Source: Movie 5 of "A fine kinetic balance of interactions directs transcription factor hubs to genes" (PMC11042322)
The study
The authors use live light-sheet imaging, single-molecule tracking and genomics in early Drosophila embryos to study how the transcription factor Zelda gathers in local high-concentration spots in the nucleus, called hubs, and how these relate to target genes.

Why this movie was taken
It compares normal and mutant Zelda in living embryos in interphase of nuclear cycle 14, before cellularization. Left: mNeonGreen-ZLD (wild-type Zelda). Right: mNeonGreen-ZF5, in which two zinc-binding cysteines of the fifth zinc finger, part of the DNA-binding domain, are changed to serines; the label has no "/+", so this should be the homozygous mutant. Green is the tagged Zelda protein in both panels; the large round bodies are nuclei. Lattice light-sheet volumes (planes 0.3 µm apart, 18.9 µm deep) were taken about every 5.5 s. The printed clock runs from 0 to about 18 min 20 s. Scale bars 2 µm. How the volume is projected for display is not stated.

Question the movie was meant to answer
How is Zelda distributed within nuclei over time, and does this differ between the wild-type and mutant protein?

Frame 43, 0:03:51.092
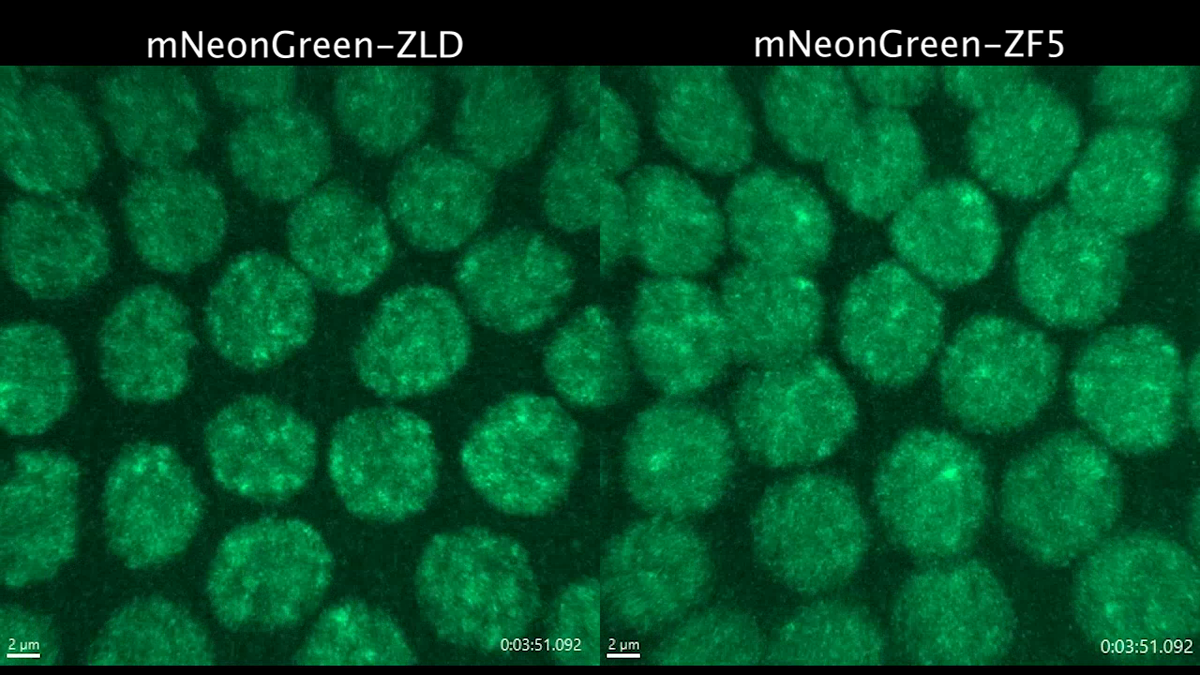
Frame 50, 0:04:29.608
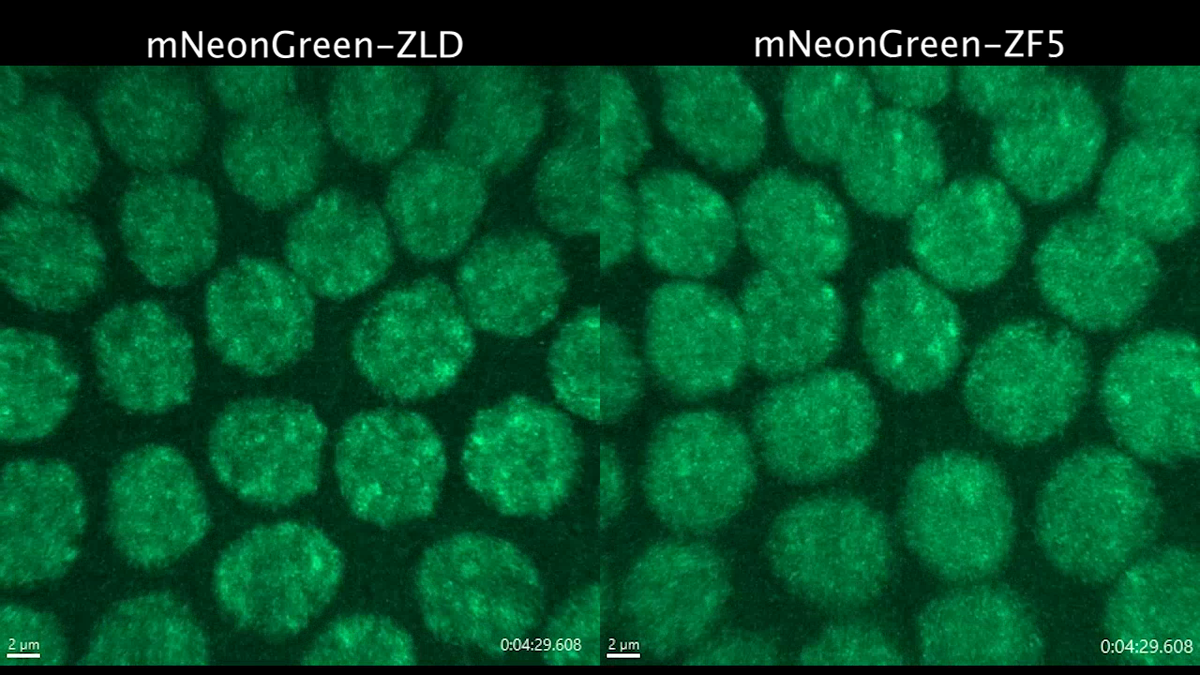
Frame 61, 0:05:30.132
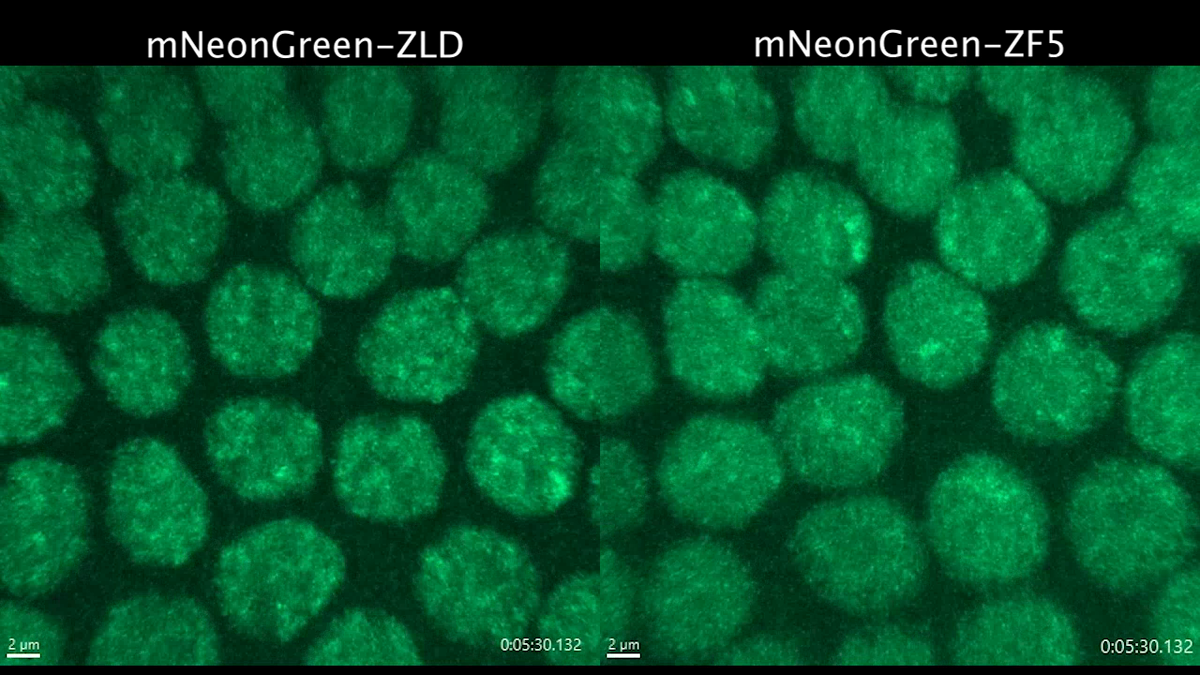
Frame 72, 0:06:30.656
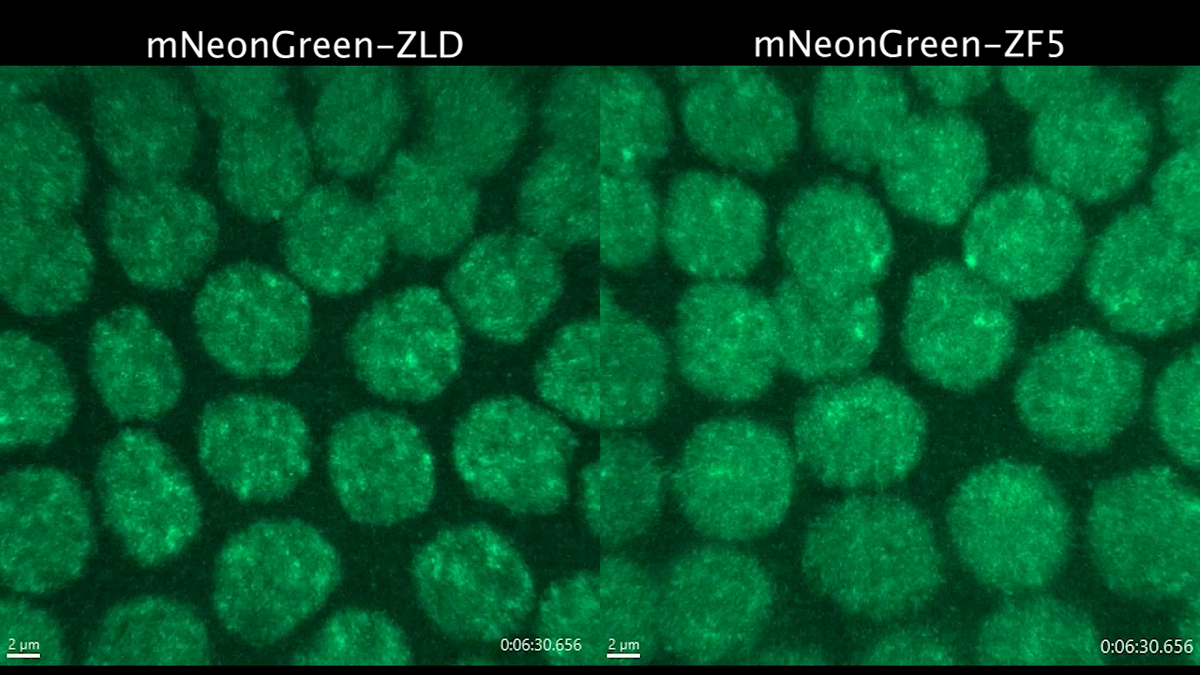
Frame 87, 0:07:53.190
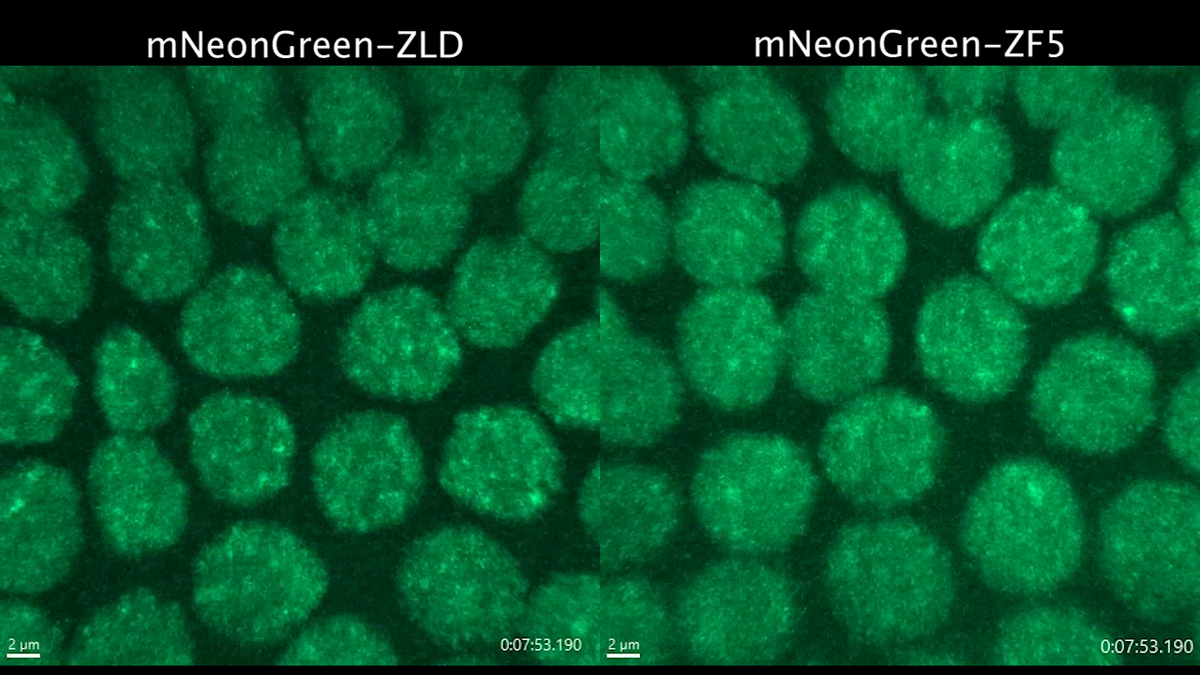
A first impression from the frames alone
A DNA-binding mutant sustains one almost unbroken accumulation for nearly three minutes. Seen: a compact or patchy ZF5 focus returns to the same interior region in the sampled frames 46, 50, 52, 57, 61, 63, 69, 74 and 80. Earlier notes found it at almost every time point from about 4:30 to 7:15. It alternates between compact and diffuse while the nucleus moves. Established: wild-type Zelda molecules stay bound for only about 5 s on average. Inference: a local scaffold must keep recruiting new ZF5 molecules. That scaffold could be residual DNA binding, partner proteins or a nuclear body, so persistence at this site may not need an intact fifth finger. The unusual feature is long persistence without the widespread foci of the wild type.

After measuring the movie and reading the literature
A long-lasting mutant Zelda spot, already reported
In one fly-embryo nucleus a DNA-binding mutant of Zelda keeps a bright spot for about two minutes without a break and on and off for over three, but the paper already reports that this mutant makes fewer, longer-lived spots, and 3 of 11 normal-Zelda nuclei in the same movie gave equally long signals.

Zelda gathers in brief bright spots called hubs. The first reader noticed that in an embryo carrying only a DNA-binding mutant (ZF5), one nucleus keeps a spot in its lower half for almost three minutes, and suggested that something other than the fifth finger must hold it there.

The tests that would settle the cause, tracking in 3D, bleaching the spot, or labelling a locus or partner, cannot be run on a projected movie. What follows concerns persistence only.

The spot is real. With the nucleus held centred, it is visible in nearly all frames from 50 to 80. A tracker finds it in 86% of frames from 46 to 82, with an unbroken run of about two minutes (48-70) and gaps of at most two frames. Eighty rotated or shuffled versions never matched it. Whether it is one object throughout is less certain: it vanishes at 71-72 and returns 0.75 um away. The nuclear texture may turn at that moment, but the estimates disagree, so two neighbouring hubs remain possible.

It is not confined to the mutant. Unbroken two-minute tracks occur in 5 of 10 ZF5 nuclei and 3 of 11 wild-type nuclei; one wild-type spot is plain to the eye. ZF5 nuclei here do hold their best focus longer on average, 16 against 9.5 frames, but from one embryo each. Three measurements go against a mutant-specific effect. The survey movies show persistent tracks in 68% of ZF5 and 72% of wild-type windows, wild-type foci have higher contrast, and equal numbers of nuclei, 2 of 10 and 2 of 11, beat the stricter shuffle test. Some of the other long tracks could be fixed overlaps of nuclei.

The paper already makes the point. It reports that ZF5 hubs are larger, more static, fewer and longer-lived, although single ZF5 molecules stay bound for only about one second instead of five. Fig. 1 shows the few bright foci, Fig. 4 gives lifetimes near 72 s against 65 s, and a Fig. 5 trace shows the mutant staying at Antp for about 1.6 minutes at a time, whereas random sites almost never keep contact beyond 55 s (Fig. S8). The authors propose recruitment through partner factors at GAF-occupied sites. Work on Dorsal shows that frequent rebinding alone can give persistent hubs, so persistence does not prove a scaffold.

What is left as new is small: one site, in one nucleus picked for being striking, followed for about three minutes with a break, beyond the roughly 120 s where the published lifetime plots end. Those plots measure something else.

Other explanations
Two or more foci passing through one projected position, or a hand-over at 71-73: about 40% for the full 198 s, about 10% for the 2-min run 48-70. For: loss and 0.75 um jump, elongated or double focus at 61 and 69, projection. Against: beats both nulls; possible texture rotation at the jump, itself inconsistent between estimates.
Histone locus body or other constitutive body: about 10%. For: two foci here. Against: they fade, and strong long tracks occur in 5 of 10 ZF5 nuclei, not all. No marker.
GAF-rich or Antp-like target as the identity of the site: about 30%, overlapping the best explanation. For: genomics in the paper and ZF5 enrichment at Antp (Fig. S8). Untested here.
Frequent rebinding alone, without a scaffold: cannot be separated from the best explanation; shown for Dorsal.
Noise or display artefact: below 3% for this nucleus. Selection: it was picked as striking (4.07 SD against a ZF5 median of 3.36). For the other long tracks a fixed overlap of nuclei is not excluded.

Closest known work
PMC11042322 (opened, the source) is the nearest: same proteins, same movie, same conclusion of fewer, longer-lived ZF5 hubs without canonical binding. Left as new: only that one site in one nucleus can be followed for about 3 min, with a two-frame break.
PMC6307861 (opened, passages): wild-type hubs persist for highly variable times with about 5 s binding; no DNA-binding mutant in the passages read.
PMC10415302 (opened, passages): Zelda clusters largely unstable, histone locus bodies stable; wild-type Zelda only in the passages read.
PMC13651869 (opened, passages): Dorsal hubs persist at target genes despite about 4 s residence, explained by binding kinetics alone; different factor.

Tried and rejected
Frame-shuffle null on all nuclei: strength beats it in 12 of 21 ZF5 and 10 of 30 wild-type windows, run length in 4 of 21 and 4 of 30, both in 3 and 3; median excess is only 0.09 SD in each genotype. So it gives no evidence that ZF5 differs, and the longest tracks (ZF5 nuclei 168 and 294, wild-type 19, 20 and 23) do not pass it on run length.
Gap-tolerant run length did not discriminate (20 of 21 ZF5, 19 of 30 wild-type windows reach 30 frames) and was dropped.
Rotation as the cause of the focus's drift is unsettled.
ZF5-specific persistence was not reproduced in the survey movies, where nuclei are small and sampling was every 11 s. A half-resolution rerun of the main movie gave z medians of 3.26 (ZF5) and 2.85 (wild type), but similar occupancy of 0.86 and 0.83.
A first survey script returned nothing and was rerun. Media-17 was not scored: its frames are mostly duplicated in pairs and it has a second colour. A search for Zelda at the histone locus body gave no direct study.

